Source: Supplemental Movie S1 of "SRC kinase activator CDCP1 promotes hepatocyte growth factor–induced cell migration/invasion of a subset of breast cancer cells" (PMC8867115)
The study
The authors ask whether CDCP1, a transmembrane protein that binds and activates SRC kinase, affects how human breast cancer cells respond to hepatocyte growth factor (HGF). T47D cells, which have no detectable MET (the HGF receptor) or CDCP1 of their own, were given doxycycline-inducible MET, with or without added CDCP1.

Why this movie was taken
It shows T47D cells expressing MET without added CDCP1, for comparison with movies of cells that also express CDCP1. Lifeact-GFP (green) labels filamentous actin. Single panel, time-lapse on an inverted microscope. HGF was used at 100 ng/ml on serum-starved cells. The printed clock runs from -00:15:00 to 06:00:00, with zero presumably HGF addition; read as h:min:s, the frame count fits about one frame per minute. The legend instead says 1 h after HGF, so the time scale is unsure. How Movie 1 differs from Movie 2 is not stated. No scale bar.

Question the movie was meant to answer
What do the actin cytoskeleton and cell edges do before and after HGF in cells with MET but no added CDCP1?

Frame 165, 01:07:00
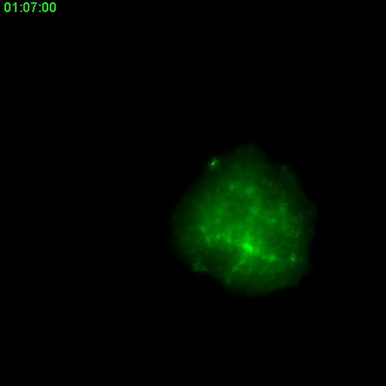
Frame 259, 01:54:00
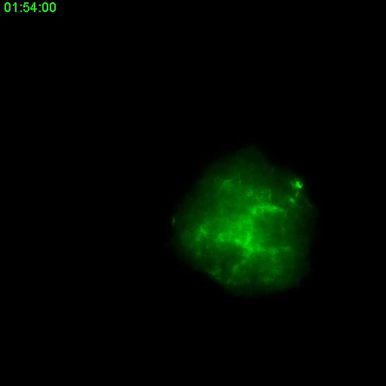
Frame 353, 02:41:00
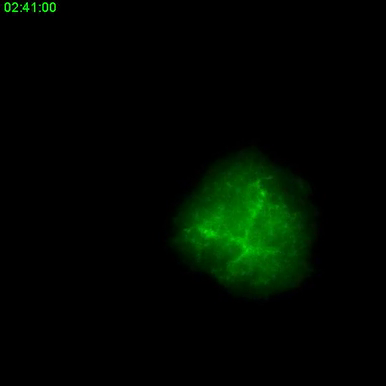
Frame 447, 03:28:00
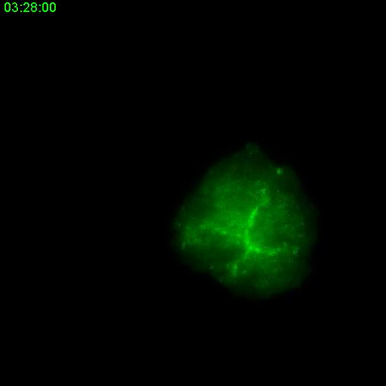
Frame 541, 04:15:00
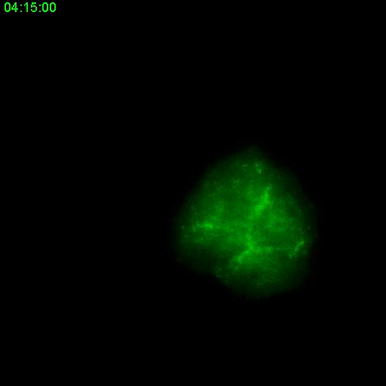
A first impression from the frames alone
A four-way actin hub resolves into two junctions whose contact lengthens and then shortens again. The hub at 60-67 min looks like a single meeting point. By 150-160 min the left/upper and right/lower-left junctions are separate. Their connecting contact lengthens to about 287 min and then shortens by about 342 min. This resembles the opening stage of a neighbour exchange that stalls and reverses, with lower-left and right-hand cells sharing the contact. It would mean that tension is being rebalanced inside a colony that neither spreads nor scatters. Better focus could exaggerate when the split begins.

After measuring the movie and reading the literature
One central cell border shortens late
In one small clump of breast cancer cells given HGF, the short actin-marked border at the centre shortens in the last hour as one of its two ends slides, while its earlier lengthening is uncertain and no cells are seen swapping neighbours.

Limits first: this is one contact in one colony. The movie has no membrane marker, depth, myosin or no-HGF control, so the tension idea was not tested. None of the three other movies has a network that can be followed.

Once early ruffling subsides, the borders between about four cells show as actin lines, meeting at two three-way corners joined by a short central contact. The reader saw a single hub split, the contact lengthen, then shorten.

The late shortening holds up. Relative to its own outer part, the inner end of the right border shifts about 7.5 px between 280-288 and 352 min, identically in odd and even frames. Both of its edges move together, as expected if the whole border is displaced. A moving line fits twice as well as two fixed lines. Some caution remains: the outer part also swings by a few pixels, and only 5.5 px of the change follows 296 min.

The lengthening is much weaker. Tracing the central line gives gaps of about 4, 9, 12 and then 25 px, and synthetic networks show that the method can read such gaps. But the jump to 25 px is abrupt, and a different fit keeps the gap at 10-14 px. On the left border only the upper edge moves; the lower edge mostly stays put, and two fixed lines trading brightness fit as well as one moving line. A tilted or broadened border would look the same. The paper's own confocal panels show very different actin at the bottom and top of such cells.

The single hub is not established either. The two methods disagree for 60-115 min (4 against mostly 9-14 px), and bright actin hides the centre. At 60 min even the swapped arrangement fits slightly better, so earlier arrangement cannot be judged.

The simplest account is an ordinary change of contact geometry: one corner slides late, after an apparent lengthening partly due to the left border broadening. No neighbour exchange occurs, and the movie ends without showing whether the contact would vanish or recover. "Stalled exchange" therefore goes beyond what is seen.

The paper uses these movies for ruffling and, in the text and figures examined, does not measure contacts. Reversible contact-length changes, failed exchanges and independently sliding corners are known in fly tissue. What is left is a single mammalian example, with no tie to HGF or CDCP1.

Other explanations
1) All of it is a change of actin label, tilt or focal depth, with fixed vertices (about 20%). FOR: left contact behaves this way (one edge moves, two fixed lines fit); actin differs strongly between bottom and top planes in Fig. 4B; weak overall focus correlation. AGAINST: right contact moves as a whole, with no sustained loss of sharpness.
2) Aborted T1 neighbour exchange, as the reader proposed (about 8%). FOR: apparent lengthening, then shortening. AGAINST: no earlier alternative arrangement established, no secure four-way point, no exchange; the unchanged arrangement fits better than the swapped one at most times. Caveat: at 60 min the swapped one fits slightly better (0.226 against 0.245), and at 156 min they are equal.
3) Real large lengthening and shortening (to about 25 px and back), without exchange (about 7%). FOR: spine trace, both frame subsets. AGAINST: line fit and left-edge test.

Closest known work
Nearest: PMC5703647 (opened): in the fly notum, junction lengths fluctuate, exchanges are reversible, and many four-way vertices fail to exchange, without change in the cell cluster's outline. Same: length change in a cluster that does not spread. Differs: fly, cadherin label, many junctions, shorter times. PMC6037471 (opened): connected vertices slide independently. Same: the right corner here moves while its outer contact stays. Differs: fly germband, membrane label, productive intercalation. PMC5379206 (opened): HGF lowers tension in spreading MDCK islands; passages read do not track single contacts. Search results only, not opened: PMC7404176, PMC11500814, PMC6063940, PMC8570695. Left as new: only one example, in HGF-treated T47D cells, of a contact end shifting over about an hour.

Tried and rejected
Frame splicing and drift as causes. Blur inventing or hiding a gap, by synthetic networks. Whole-contact movement of the left border: rejected as unproven because only one edge moved. One-point and swapped-arrangement fits: usually worse, with exceptions listed. Search for repeats in Movies S2-S4: 0 of 3 usable. Literature searches found no direct match for HGF-treated carcinoma colonies, which is a limited search.

